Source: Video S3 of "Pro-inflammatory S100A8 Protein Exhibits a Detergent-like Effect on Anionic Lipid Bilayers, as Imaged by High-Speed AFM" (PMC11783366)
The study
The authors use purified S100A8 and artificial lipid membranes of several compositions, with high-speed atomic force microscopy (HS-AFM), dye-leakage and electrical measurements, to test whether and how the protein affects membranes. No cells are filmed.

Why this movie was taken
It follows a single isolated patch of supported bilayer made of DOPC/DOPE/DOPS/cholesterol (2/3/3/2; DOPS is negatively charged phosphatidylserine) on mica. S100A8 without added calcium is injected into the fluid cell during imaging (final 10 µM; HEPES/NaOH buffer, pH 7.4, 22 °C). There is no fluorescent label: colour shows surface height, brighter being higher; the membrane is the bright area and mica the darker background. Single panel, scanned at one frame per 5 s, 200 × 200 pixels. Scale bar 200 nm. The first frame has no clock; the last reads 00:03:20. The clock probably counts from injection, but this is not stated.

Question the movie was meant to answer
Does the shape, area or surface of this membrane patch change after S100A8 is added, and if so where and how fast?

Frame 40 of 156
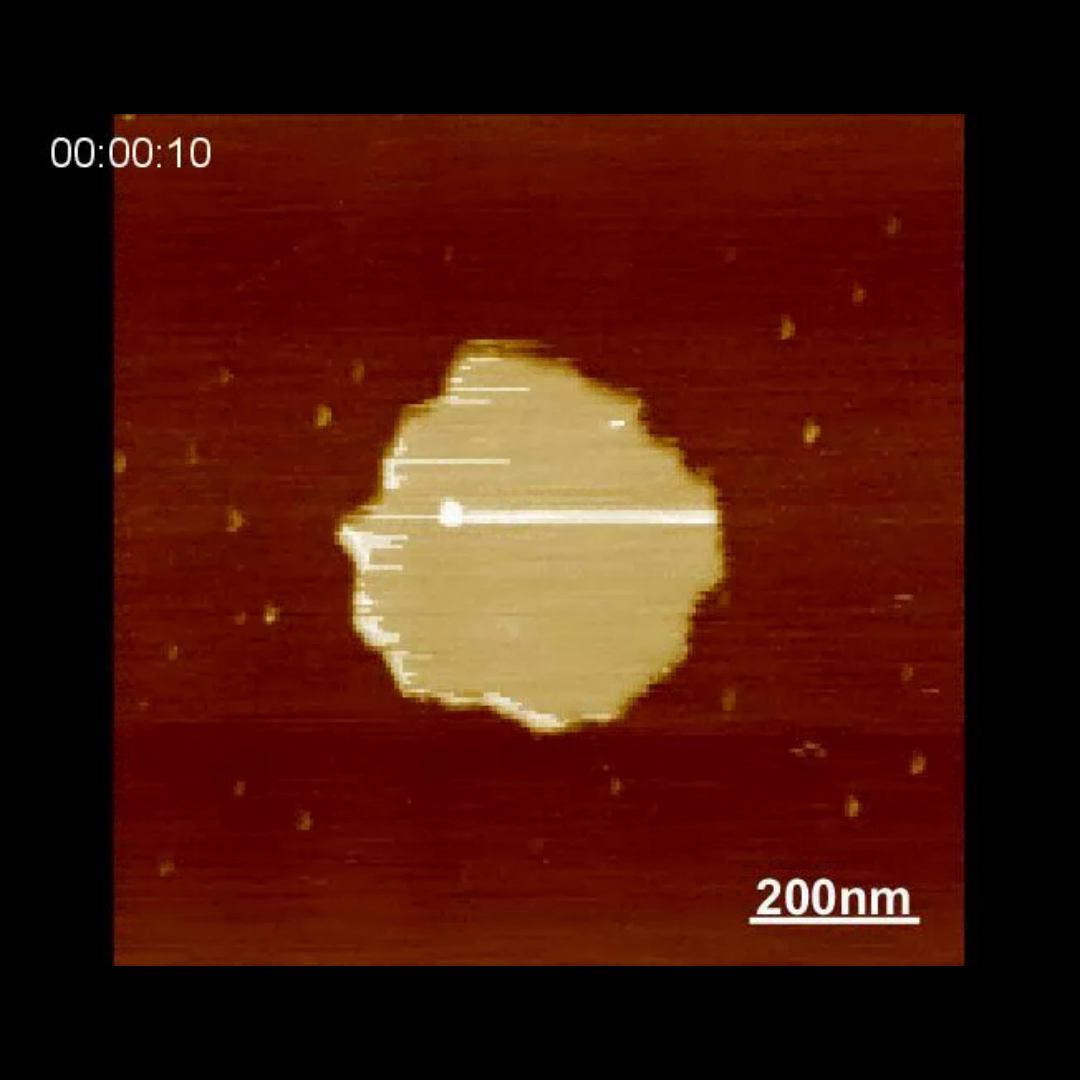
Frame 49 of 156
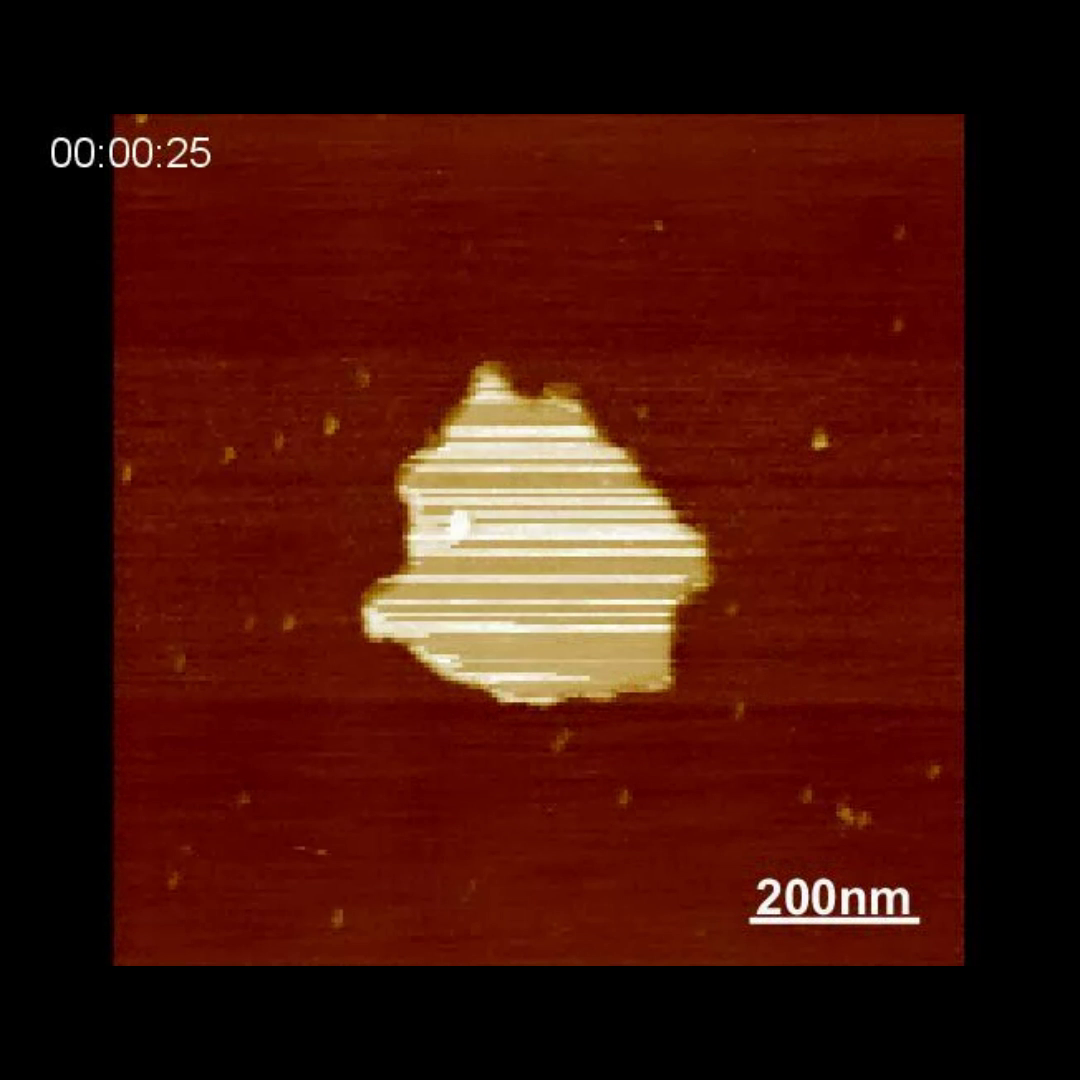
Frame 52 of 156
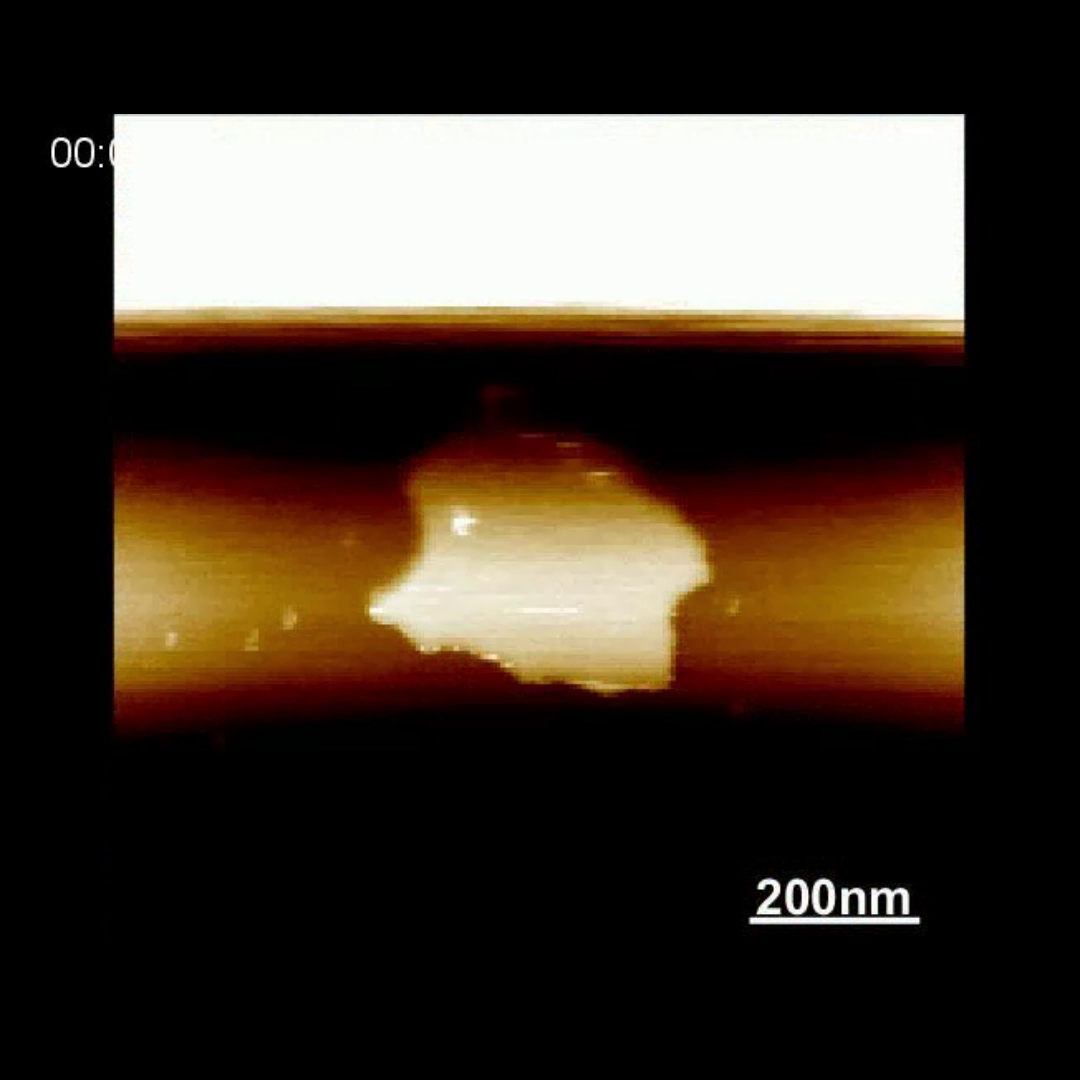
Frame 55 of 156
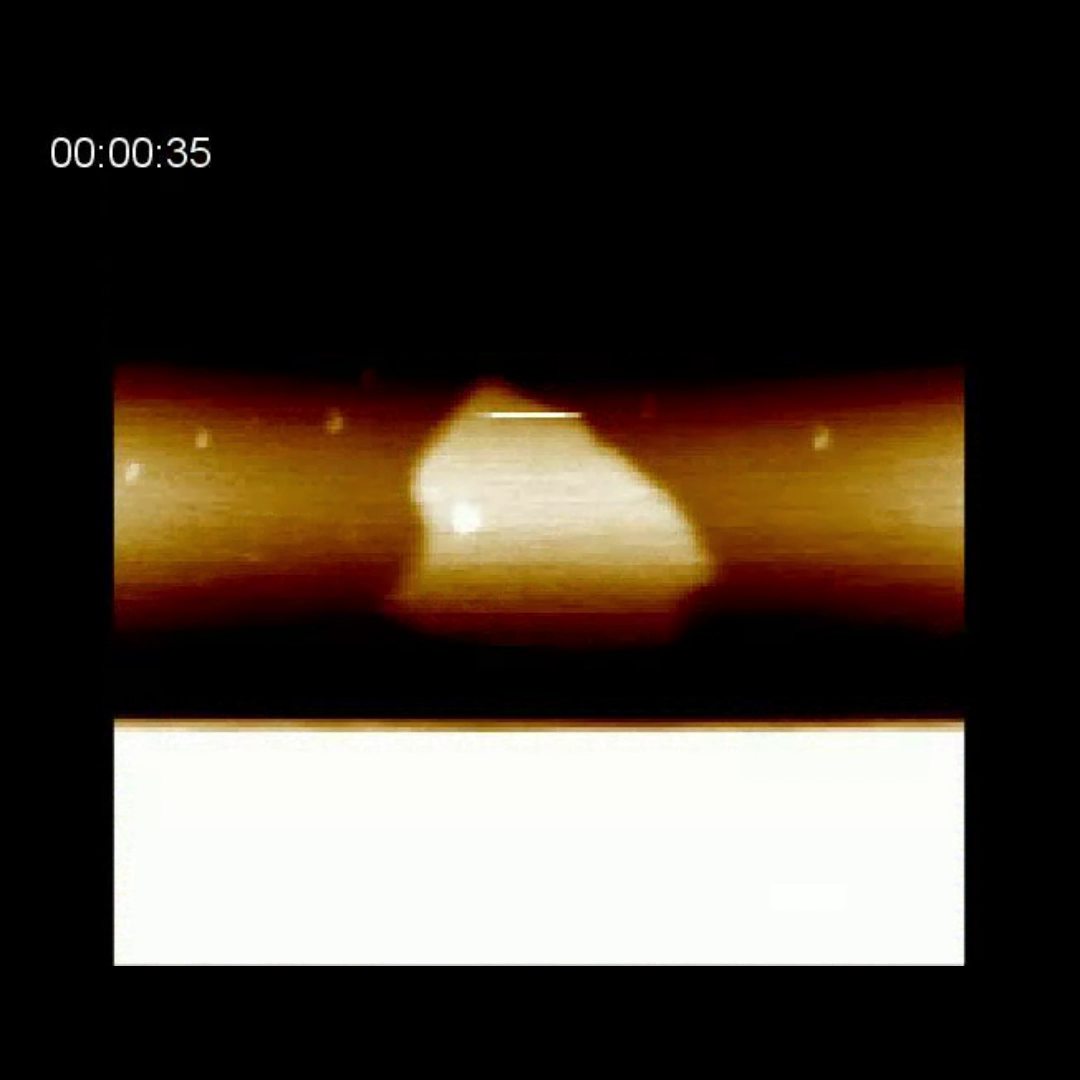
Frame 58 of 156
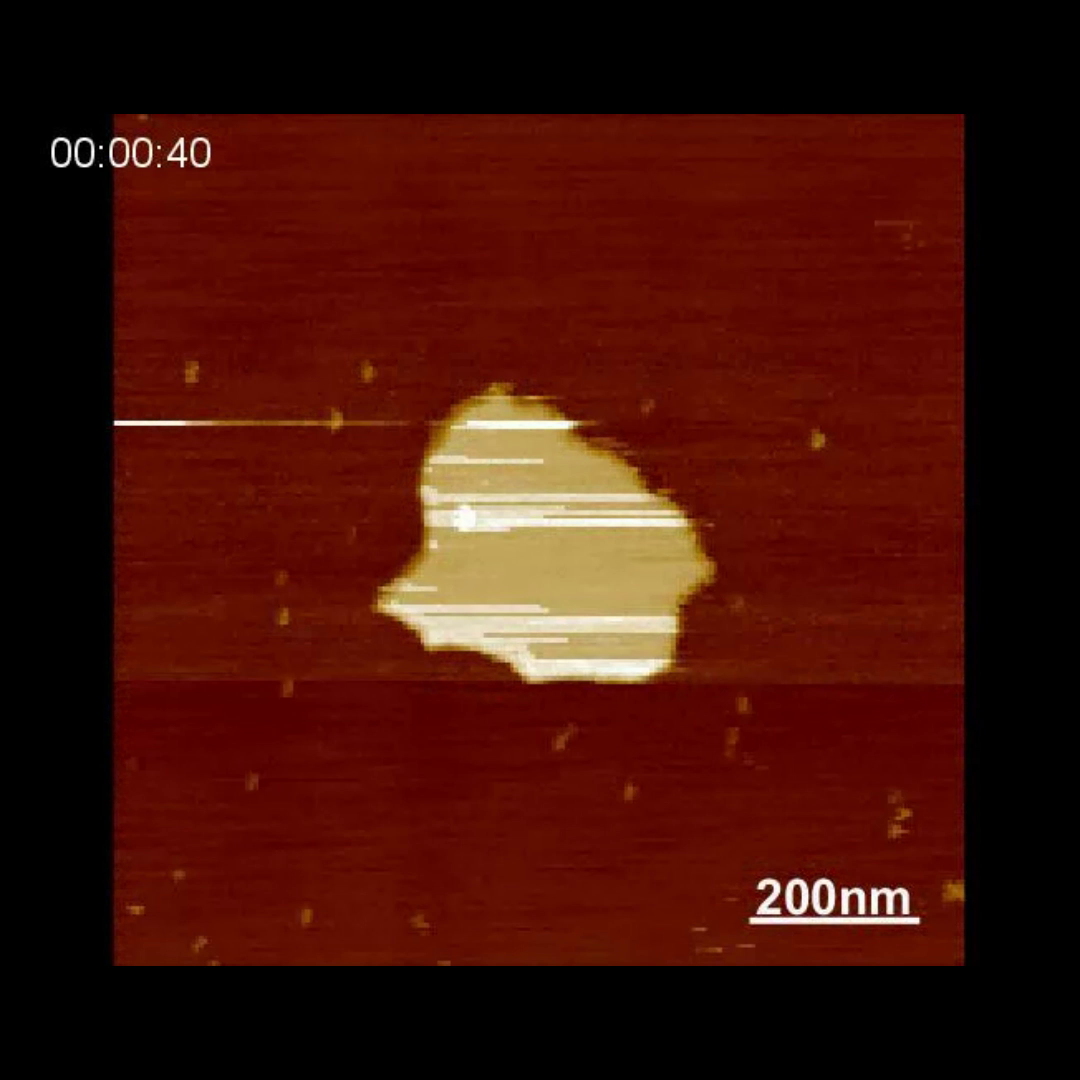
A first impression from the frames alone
A metastable high state starts at edges or the bump and lasts longer as dissolution proceeds. At 0:10 most high segments are short streaks beginning at the left rim, and one starts at the bump and runs to the opposite rim. By 0:25 many cross much of the membrane, and by 1:40 nearly all lines are high. The two levels look discrete, stay mostly within the membrane and can revert: the lower lobes are partly low again at 1:15. The streak pattern suggests the tip is switched into another interaction state when it meets an edge, then drops back at random. A lengthening lifetime could report a changing membrane surface (softening, adhesion, bound protein) or a progressively altered tip. This is more informative than the covered fraction alone.

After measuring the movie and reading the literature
Bright membrane streaks probably come from the probe
The bright lines on the shrinking membrane patch are real two-level jumps that usually begin where the probe meets an edge and persist longer later on, but they flip between lines only 5 nm apart and in 3 of 23 scans a similar high reading runs out over bare mica, so they most likely reflect the probe or its feedback rather than membrane thickness.

The tests that would decide the cause (retrace, phase, a changed setpoint, the same used tip on an untreated patch) cannot be run from this movie. What follows separates what is seen from what is inferred, for one patch and one tip.

Seen. After S100A8 is injected the patch shrinks from its edge, and bright scan-line segments appear on what remains. They form a second grey level that runs parallel to the first. Of 895 patch lines, 629 are high just inside the left rim, whereas switching on within the interior is rare, 0.0035 per pixel, and in frame 40 clusters at the bump. The chance of dropping back falls from 0.12 per pixel at frame 40 to 0.015 at frame 49 and about 0.004 at frames 67-70. A fixed window near the rim shows the same fall, so the narrowing patch does not cause it. The first reader's observation is therefore confirmed. The covered fraction rises unevenly, but the apparent setbacks in lifetime lie within error.

Inferred. The probe or its feedback has two states and a step switches it up (about 80%). Neighbouring lines 5 nm apart take opposite levels in 21 of 56 pairs in frame 49, although the tip radius is 24 nm; real relief cannot do that. In 3 of 23 scored scans a high reading extends over bare mica, most strikingly in frame 76, where it covers most of the left mica in 17 of 18 consecutive lines. Imaging also changed at injection: rims became about twice as sharp and a particle on the left rim vanished.

Against this reading: in the other 20 scans the state ends at the patch, and the grey jump over mica differs from the one on the membrane, so they may not be one state. Later scans flip less often, 8 of 18 scans show row-to-row memory, and 4 of 15 scan pairs repeat high rows in place. No streaks are seen before injection or in the three other movies (0 of 3), though the earlier scans are blurred and S4 offers few rims. A changing membrane surface that helps to hold the state thus keeps about 15%.

The paper prints the streaks in Figure 5B-C without comment. The nearest effect I opened, parachuting, gives ramps after falling edges, not plateaus begun at a rising one. Tip-borne lipid or protein is a plausible carrier but untested. The practical lesson is modest: late brightness on this patch should not be read as thickness or bound protein. The area loss does not rest on the streaks.

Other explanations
1. Membrane surface becoming softer, stickier or protein-coated. For: the state ends at the patch in 20 of 23 scans; hazard falls about 30-fold as the patch dissolves; none before injection. Against: high readings over mica in 3 scans, adjacent-line flips, none in S4 with the same lipid and protein. About 15%, more likely as a contributor to tip-surface interaction than as the sole cause.

2. Real protein layer or folded bilayer imaged as relief. Against: flips below the tip radius, full-width lines along the scan axis. About 2%.

3. Plain parachuting. Known to give slow ramps after falling edges; here plateaus begin at the rising left rim and drop abruptly. It or overshoot may explain the short combs in frame 40. About 3% as the whole cause.

4. Narrowing patch makes late lines look fully high. Rejected for the lengthening: the fixed-window hazard falls too.

5. Display. Scan repeats and clipping are real but cannot create within-line switching.

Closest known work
Nearest opened: PMC11821051 (passages), parachuting in dynamic AFM. Same: false height from a feedback with a small, saturated error signal. Differs: ramps after falling edges, not two-level plateaus started at a rising rim.
PMC11783366 (opened): shows the streaks in Figure 5B-C, does not discuss them.
Abstract only: PMC5736643 (apparent WS2 step height depends on amplitude and setpoint), PMC12735085 (Pep-1 erodes bilayer patch edges), PMC7496922 (HS-AFM tip disturbs binding).
Left as new: only the measured fall of the drop-back hazard in this movie. Contaminated tips giving horizontal streaks is established laboratory knowledge; no paper found in checks describes this exact pattern.

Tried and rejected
Narrowing-width explanation: rejected by the fixed-window hazard. Recurrence of high rows as a sign of surface structure: 4 of 15 pairs positive, so mostly absent but not zero. Lag-1 row memory: positive in 8 of 18 scans, does not decide. Lifetime setbacks after disturbances: intervals overlap, dropped as evidence. Frame 76 as a reset: fraction had already fallen at frame 73, dropped. Streak metric across movies: fails for S1 and shifted scans. Rows 182, 188 and 189 on the right are the scale bar. Pre-injection scans are not a fair control because rims are blurred about twofold.

